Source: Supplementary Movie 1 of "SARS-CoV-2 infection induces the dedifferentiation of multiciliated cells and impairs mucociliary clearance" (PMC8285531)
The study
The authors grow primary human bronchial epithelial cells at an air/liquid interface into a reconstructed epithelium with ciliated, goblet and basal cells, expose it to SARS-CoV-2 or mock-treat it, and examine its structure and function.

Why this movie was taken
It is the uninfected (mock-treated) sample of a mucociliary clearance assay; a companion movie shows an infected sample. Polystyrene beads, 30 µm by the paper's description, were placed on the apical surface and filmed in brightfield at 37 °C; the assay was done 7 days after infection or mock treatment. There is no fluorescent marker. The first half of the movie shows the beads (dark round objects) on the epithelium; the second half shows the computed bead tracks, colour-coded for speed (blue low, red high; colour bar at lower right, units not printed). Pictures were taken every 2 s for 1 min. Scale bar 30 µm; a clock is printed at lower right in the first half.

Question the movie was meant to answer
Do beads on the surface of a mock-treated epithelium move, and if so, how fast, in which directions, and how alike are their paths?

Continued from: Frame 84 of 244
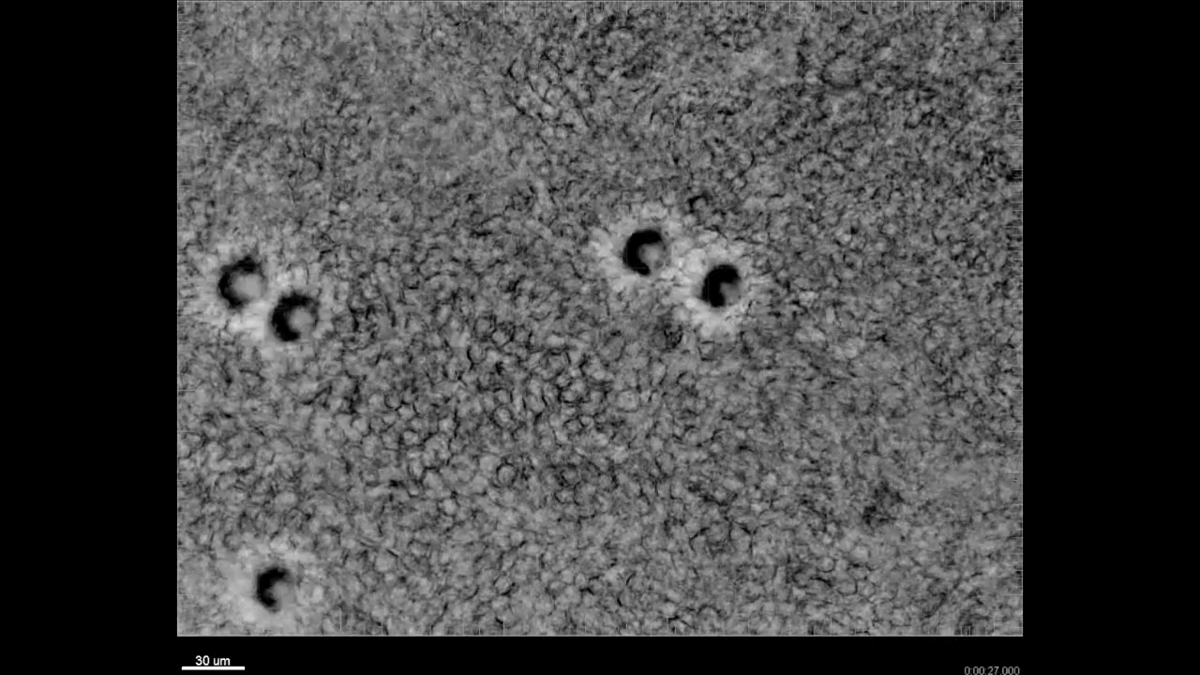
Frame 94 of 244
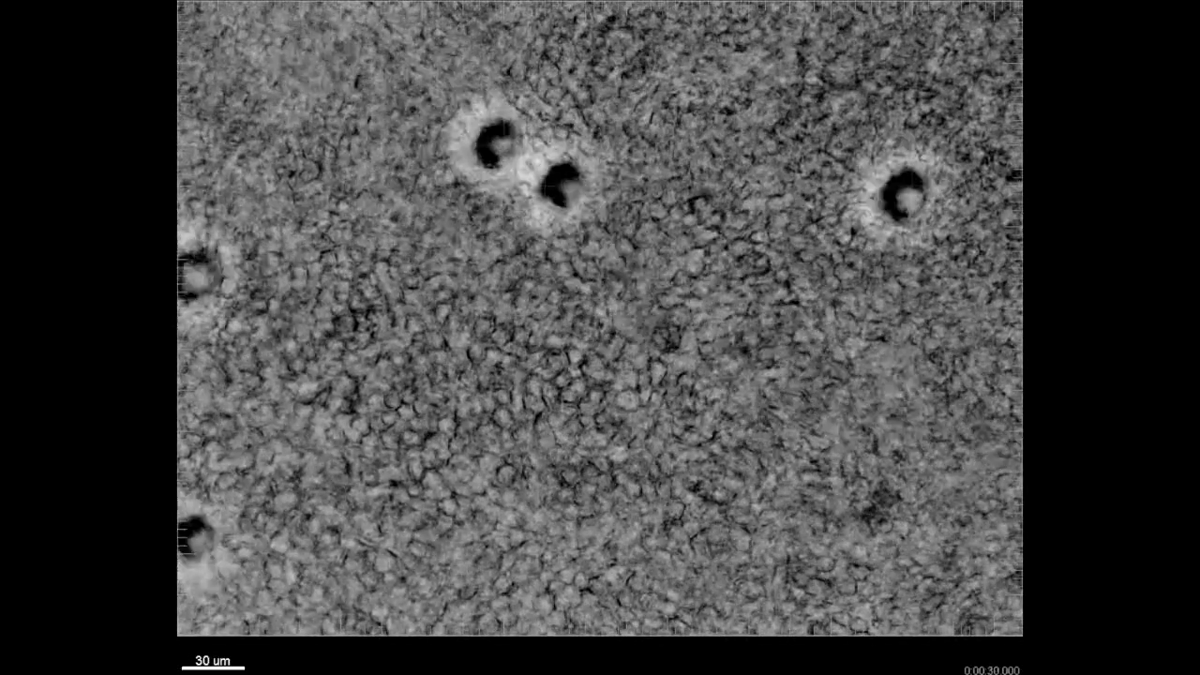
The ciliated epithelium now carries cargo somewhat faster along its quicker lanes. The crossing pair averages about 29–30 µm/s over three clock seconds. It averaged about 20 before, but that span held two seconds in which every bead moved about half as far as usual; outside them it ran near 23–24, so the real gain is about a quarter. The bead newly arrived from upstream covers about 34 µm in the last second. The slow beads freed earlier hold a steady 16–18 µm/s until one leaves and the other reaches the edge, so their release was lasting. The lower-left bead rises from about 11 to 15 µm/s. Unequal gains, and none in the freed beads, argue against frame timing alone. The beads may have entered better-aligned cilia or thinner mucus; lighter loading as cargo clears could also contribute, but neither is resolved.

All paths still run up and left, within roughly 15–20° of each other, as shared ciliary alignment would produce, while speed differs about twofold between lanes. The crossing pair stays about 40 µm apart, then closes to 37–38 µm as its rear bead gains. This still fits either mucus tension or uneven flow.

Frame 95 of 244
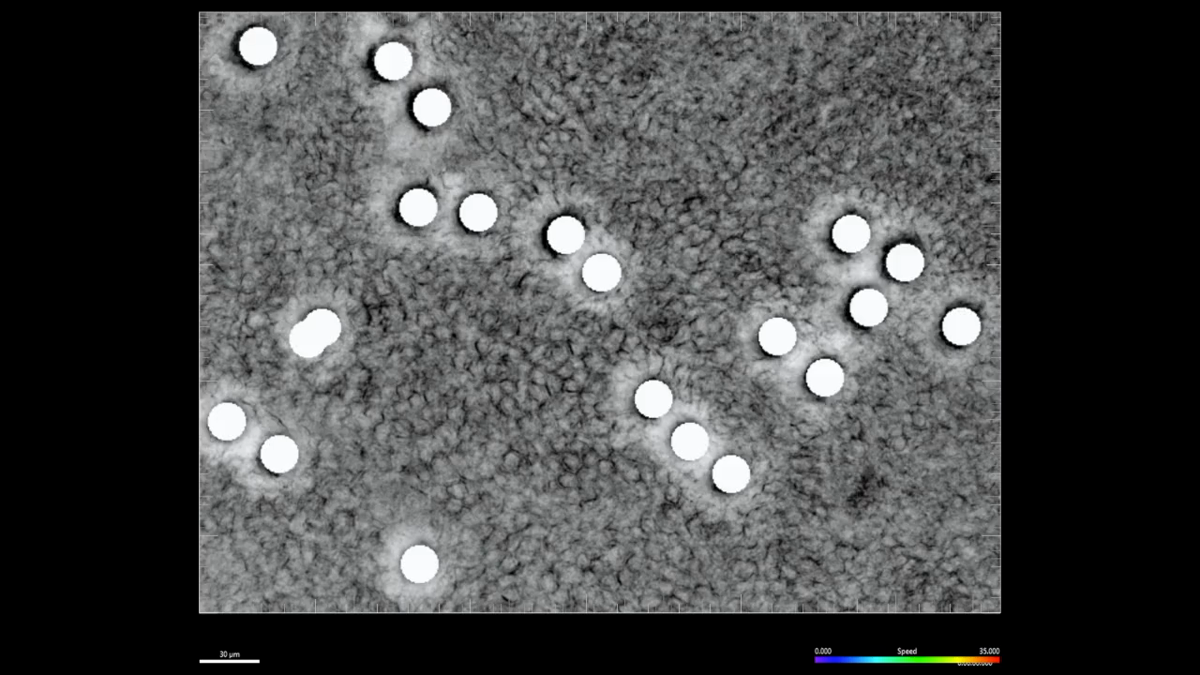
The epithelium has not pulled its cargo back. The first half ends at 30 s on the printed clock, and the movie now replays from time zero with white discs marking the detected beads. The two frames therefore bracket the assay: of about twenty beads on this patch at the start, only one, from the former row of three, is still at the edge at the end, beside four later arrivals. The cell pavement looks the same at both times, down to its dark patches, so transport emptied the patch without visible damage or cell loss.

Two discs overlap where earlier notes followed the slow solitary bead. Their centres are only about 9 µm apart, less than a bead width, so this is probably one bead detected twice, and its tracks need caution.

The speed scale runs to 35, matching clock-based µm/s. But about 31 pictures taken every 2 s would span a minute, not 30 s, so all my speeds may be twofold too high; directions and lane ratios stand.

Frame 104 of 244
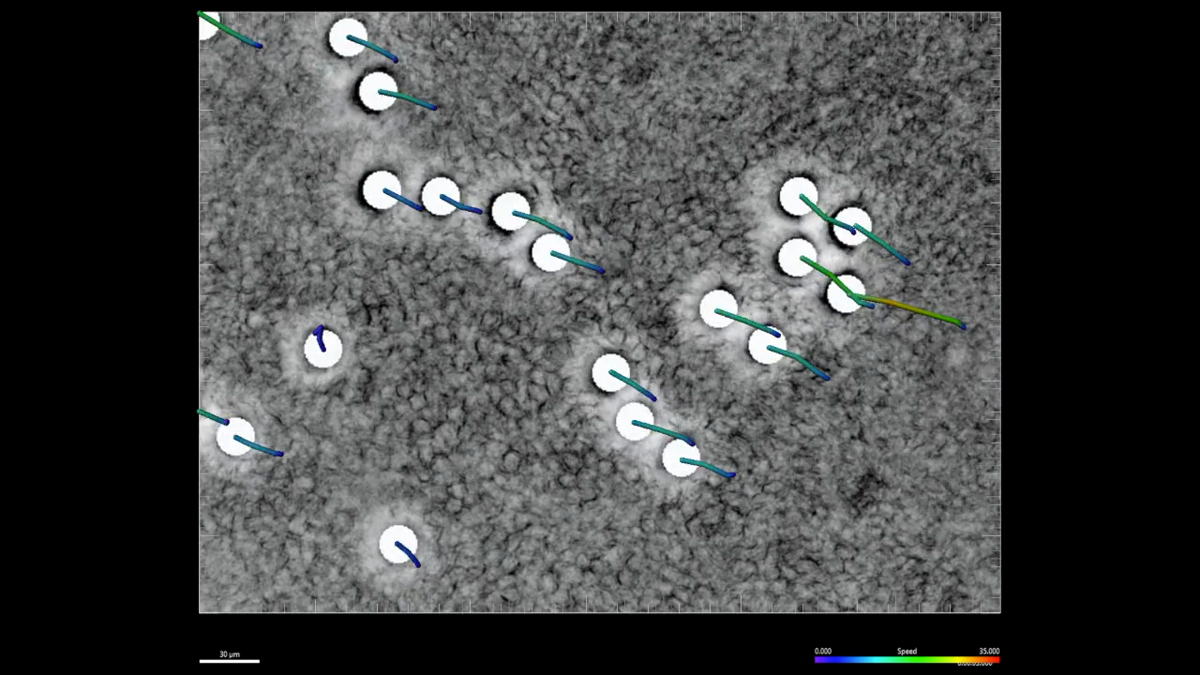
The epithelium's first three clock seconds, now drawn as bead tracks, confirm that its cilia move cargo along nearly parallel, gently bending paths at very unequal speeds. The overlay rates most beads at roughly 7–15 µm/s, matching my clock-based values, so both share the same timing doubt. Almost every track begins slow, including those far apart, which still points to frame timing.

The rightmost bead helps explain the catch-up seen earlier. It covers about 35 µm in the second clock second, then about 20 as its gap to the bead ahead narrows from about 47 to 30 µm, one bead diameter, and holds there, completing the four-bead group. It therefore probably stops gaining because it has come into contact. Attraction through mucus or the liquid surface could pull it in, but alone would hold the leader back. Instead, the leader is the next fastest in the group, so a fast ciliary lane probably contributes.

The doubled disc has resolved into one bead, whose slow hairpin path fits weak, fluctuating local flow or a small eddy.

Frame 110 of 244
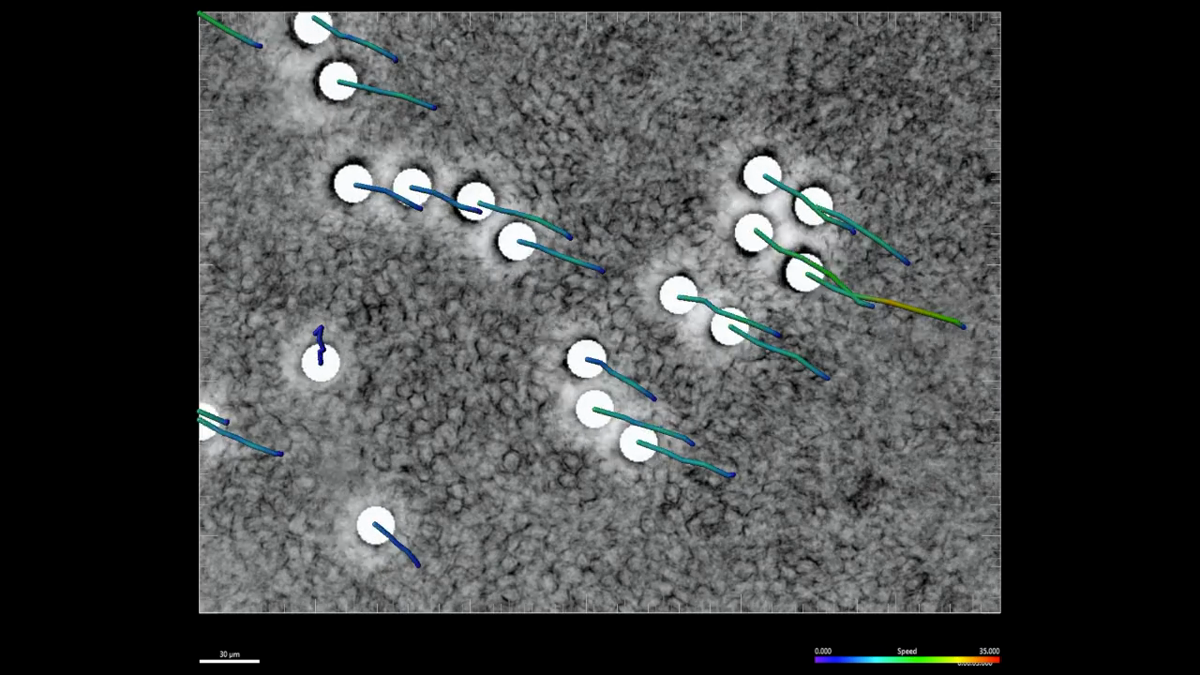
The replayed third to fifth clock seconds show the epithelium holding a shared direction while its local drive differs over about one bead diameter. Most beads advance 15–25 µm up and to the left, with the first second shorter than the second in nearly every track. In the row of three, the upper bead covers about 14–16 µm and its neighbour, some 27–30 µm away, about 21 µm, so the row turns with little change in spacing. Weaker cilia or thicker mucus beneath the upper bead could cause this.

The tracks also qualify the fast-lane explanation for the catch-up. The trailing bead crosses nearly the same cells that its leader crossed at about 18–21 µm/s, yet it makes about 10, then 15–16. The shared short second explains part of this slowing, and contact with the group about 30 µm ahead could explain the rest. A fast lane is therefore neither confirmed nor excluded, though changing flow remains possible.

The solitary bead drifts another 7 µm downward, across the stream, so its local drive remains weak or misdirected.

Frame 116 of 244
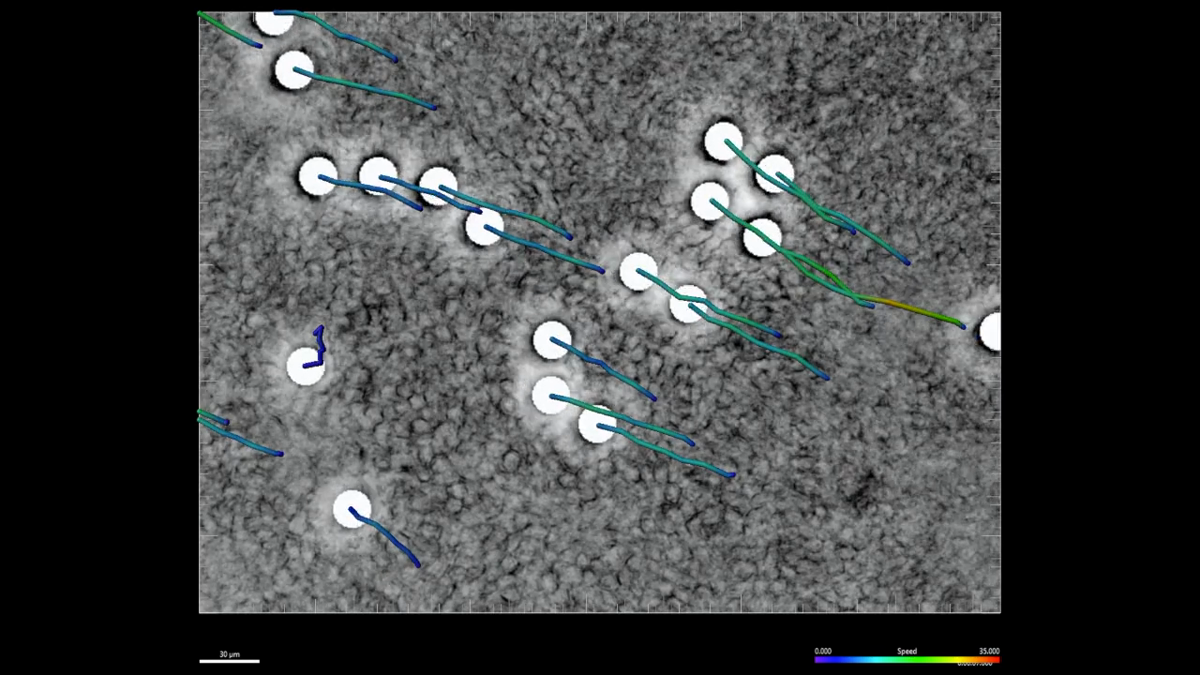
The epithelium keeps up its clearance from the fifth to the seventh clock second, and the push on neighbouring beads becomes more even. In the row of three, the upper bead moves about 9–10 µm in the first second while its neighbour moves 12–13 µm; in the next both move about 10–12 µm, so the lag shrinks without quite vanishing. The upper bead may have left a weakly driven patch, or contact and shared drag may be evening out the two.

Direction still varies across the tissue. The four-bead group climbs about 40° above the left-pointing axis at 12–14 µm/s, while the chain runs at about 5–25° and 9–10 µm/s. Both beads of the middle pair steepen at about the same time, although they lie over different cells about 30 µm apart. Coupling between touching beads or a shared flow could turn them together, so this small bend gives no clear sign of cells along the path steering each in turn.

The solitary bead turns left and moves about 7 µm, now roughly with the stream. A new bead enters from upstream.

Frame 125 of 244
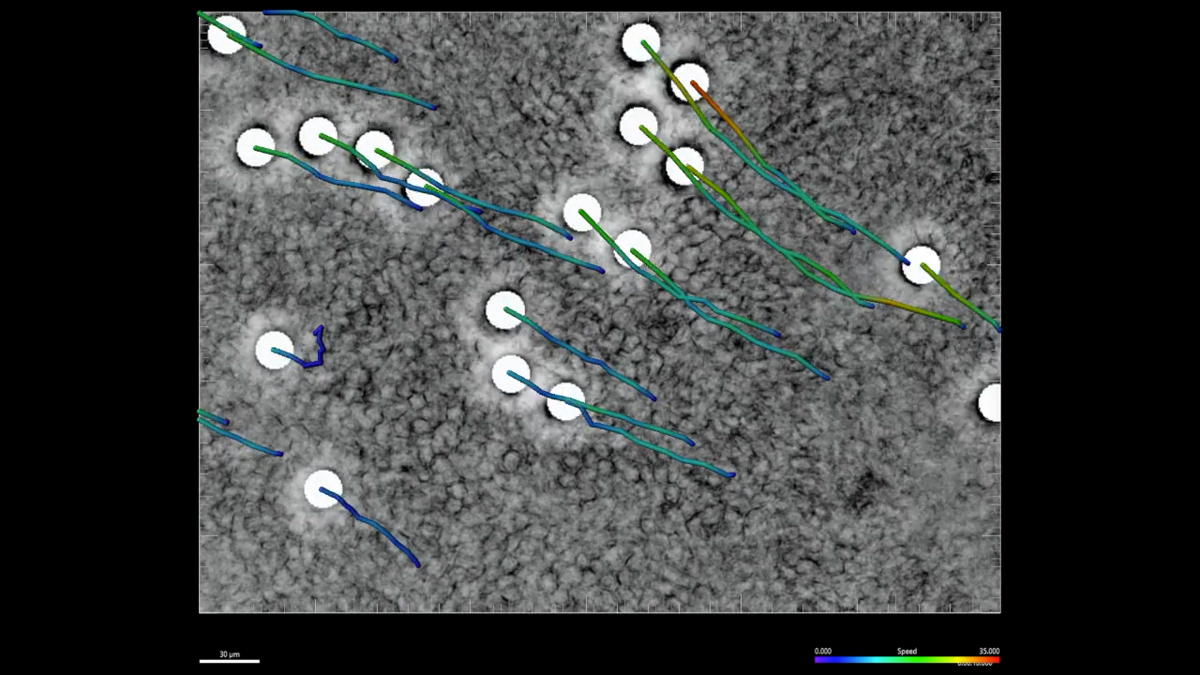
The epithelium quickens its clearance from the eighth to the tenth clock second, after a shared short step. From 7 to 8 s the beads move only about 0–10 µm; every lane is cut by about half at once, as near 1 s and 4 s, so uneven picture spacing is the simplest cause. In the next second the four-bead group covers 20–25 µm and the middle pair about 16. Later changes differ by lane and so are probably real: the group's upper two beads reach about 30 µm/s, its left lower bead stays near 22, and the row's lowest bead drops from about 10 to 6.

This uneven drive opens the group between its upper and lower pairs, from about 31 to 42 µm, while each pair stays roughly 30 µm apart, in contact, so whatever joined the pairs is stretching or giving way.

Nearly all headings steepen together by about 15° at 8–9 s, then flatten again in the last second over a still pavement. Cultured cilia reorient over hours to a day (PMC7242329), so this swing more likely reflects the shared liquid or mucus layer. The solitary bead joins the stream at 8–10 µm/s.

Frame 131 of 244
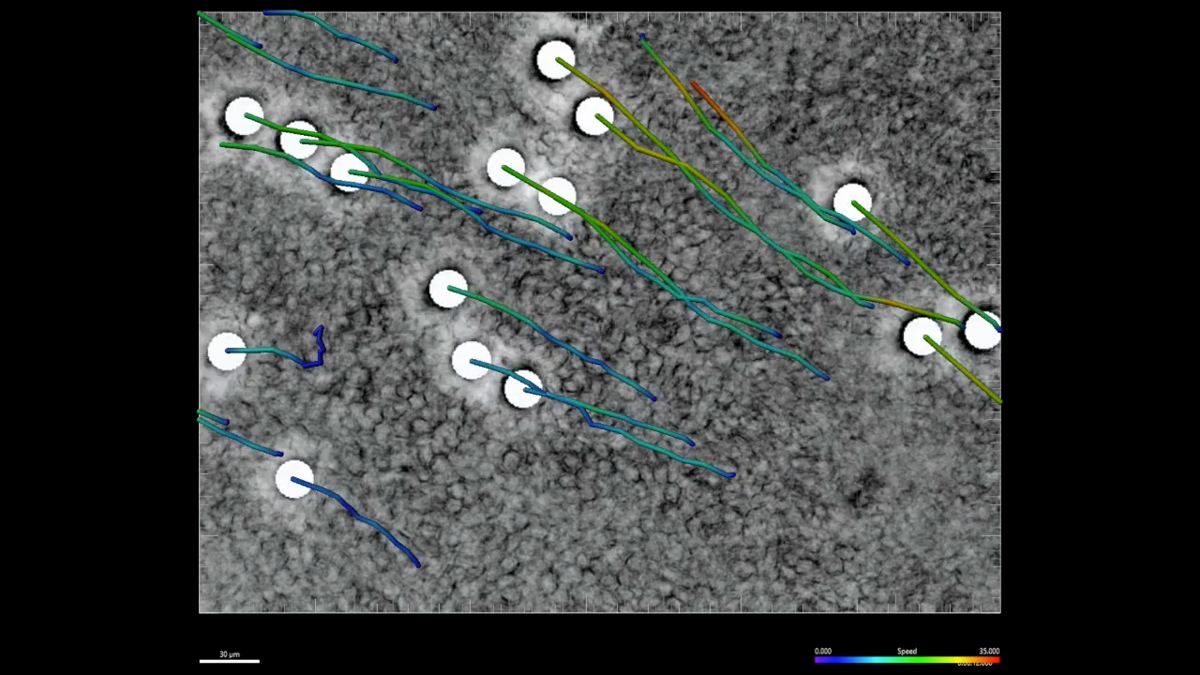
The epithelium's clearance keeps strengthening, unevenly: over the tenth to twelfth clock seconds the middle pair rises from about 20 to 26 µm/s, while the chain stays at 18–20 and the two lowest row beads hold 11–12, up from 6–9 just before. Unequal gains argue for real changes in ciliary drive or mucus drag beyond any timing error.

One apparent halt is false. The upper-left bead of the four appears to stop, but its companion moved about 35 µm into the vacated spot and inherited its track, as the leader left at the top edge. Both then exit, so the short slow end of that track is a linking error, not failing cilia.

Lane shear also begins breaking up the row of three: its upper bead runs at 14–16 µm/s, widening its gap to the middle one from about 33 to 38 µm, beyond contact, so the later separation started here. The solitary bead follows the stream but slows from about 15 to 9 µm/s, suggesting its local drive still fluctuates.

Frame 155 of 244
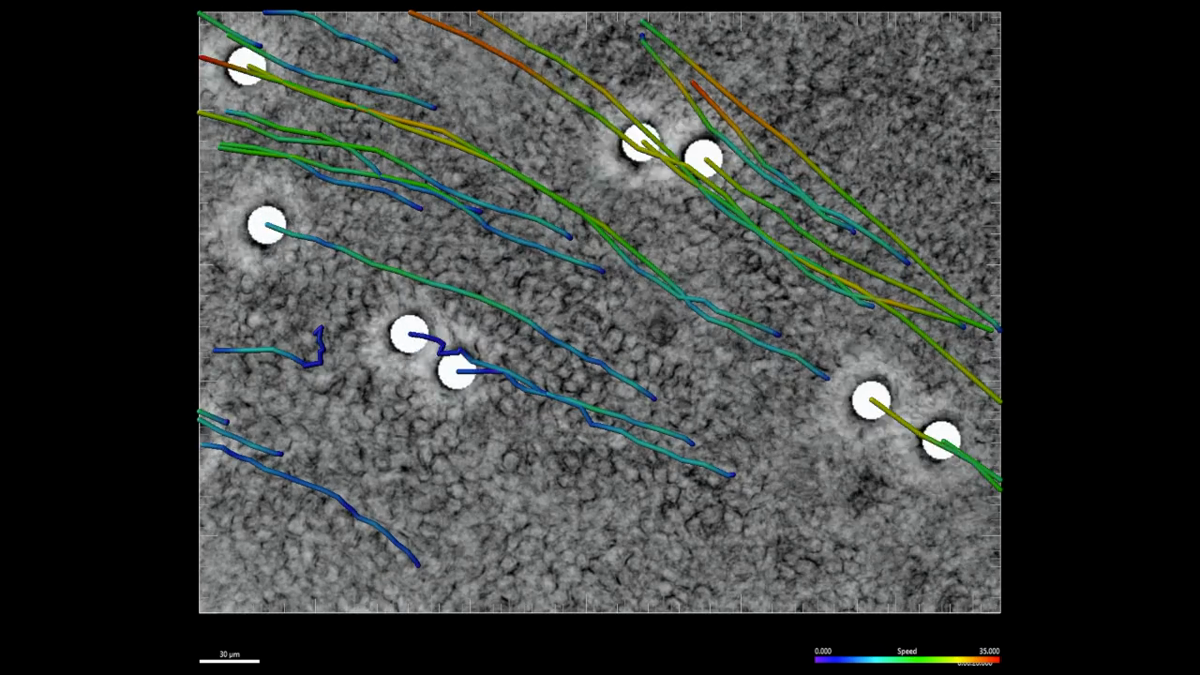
The epithelium keeps emptying its patch over the twelfth to twentieth clock seconds, while its drive falls steeply toward one slow zone. The two beads from the right edge travel about 165–172 µm (21 µm/s), staying 30–32 µm apart, and the follower of the middle pair keeps the same pace. The upper row bead averages 12 µm/s, but its former neighbours, in a lane only about 30–40 µm away, manage just 4–5. That difference of two- to threefold across a few cell widths pulls the row apart (gap about 39 to 91 µm), whereas the lower two, in equal flow, still move as a touching pair. In washed human airways, flow stays correlated over only about 23 µm, close to the spacing of ciliated patches (PMC11092836), so a change over this distance could arise from patchy ciliation, though patches are not visible here.

The slow pair's leader did not simply decelerate: its path kinks about 6 µm sideways before turning left again. The bead itself makes this detour in the untracked view, so it is not a tracking error; weakly aligned cilia or a mucus tether could allow it. The remaining four-group and chain beads exit, some at nearly 30 µm/s, and another pair enters upstream.

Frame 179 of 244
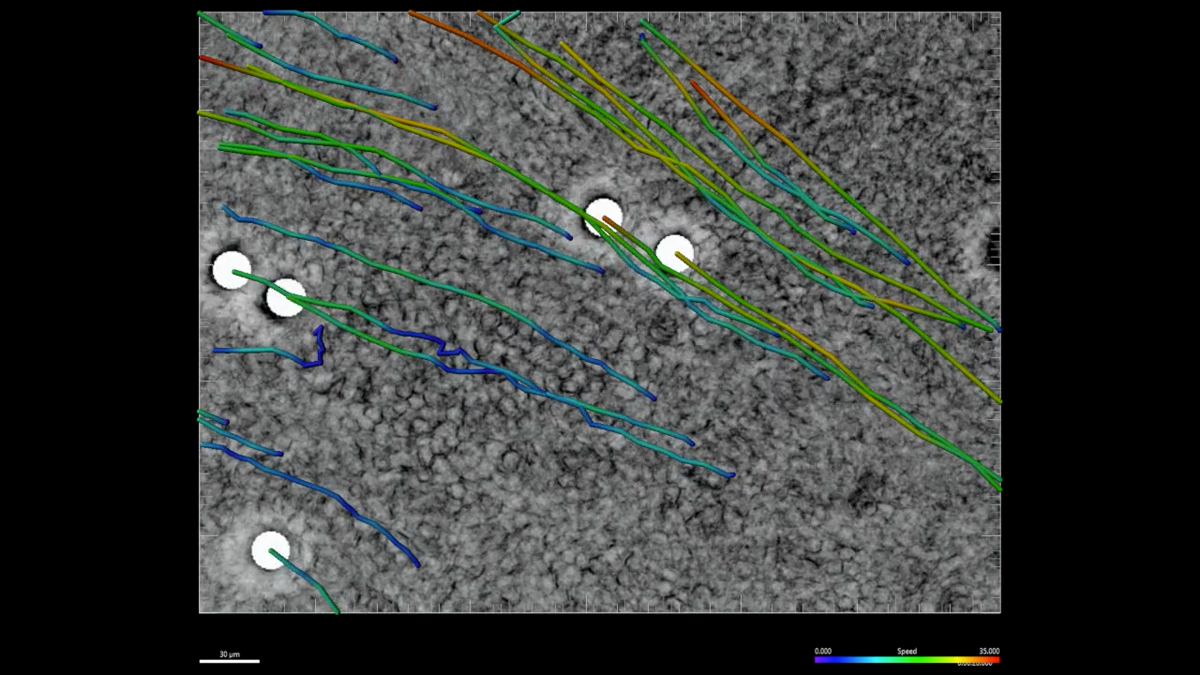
The epithelium frees its slow pair, and the tracks suggest that the drive changed with time, not only with place. Both beads creep at about 3–7 µm/s until the 22nd clock second, then rise together to about 8, then 13–15, and on to 17–20 µm/s. They do so over different cells, about 30 µm apart. This weakens frame 84's idea that they passed off a weak ciliary patch; a shared mucus tether giving way, or locally thinning mucus, fits better, although touching beads could also drag each other along. The pair goes from about a quarter to some 85% of the crossing pair's speed, so frame timing cannot explain it.

That crossing pair also retraces cells over which the middle pair began at roughly 14–15 µm/s outside the shared short steps, and it now passes them at 22–26. The same cells therefore carry cargo more than half again as fast. Ciliary beating, mucus or load may have changed. Its gap stretches from 40 to 47–49 µm and returns to about 39.

The hooked track at the top edge is probably a linking error: the follower inherited its departing leader's track. Another bead enters at lower left at 10–11 µm/s.

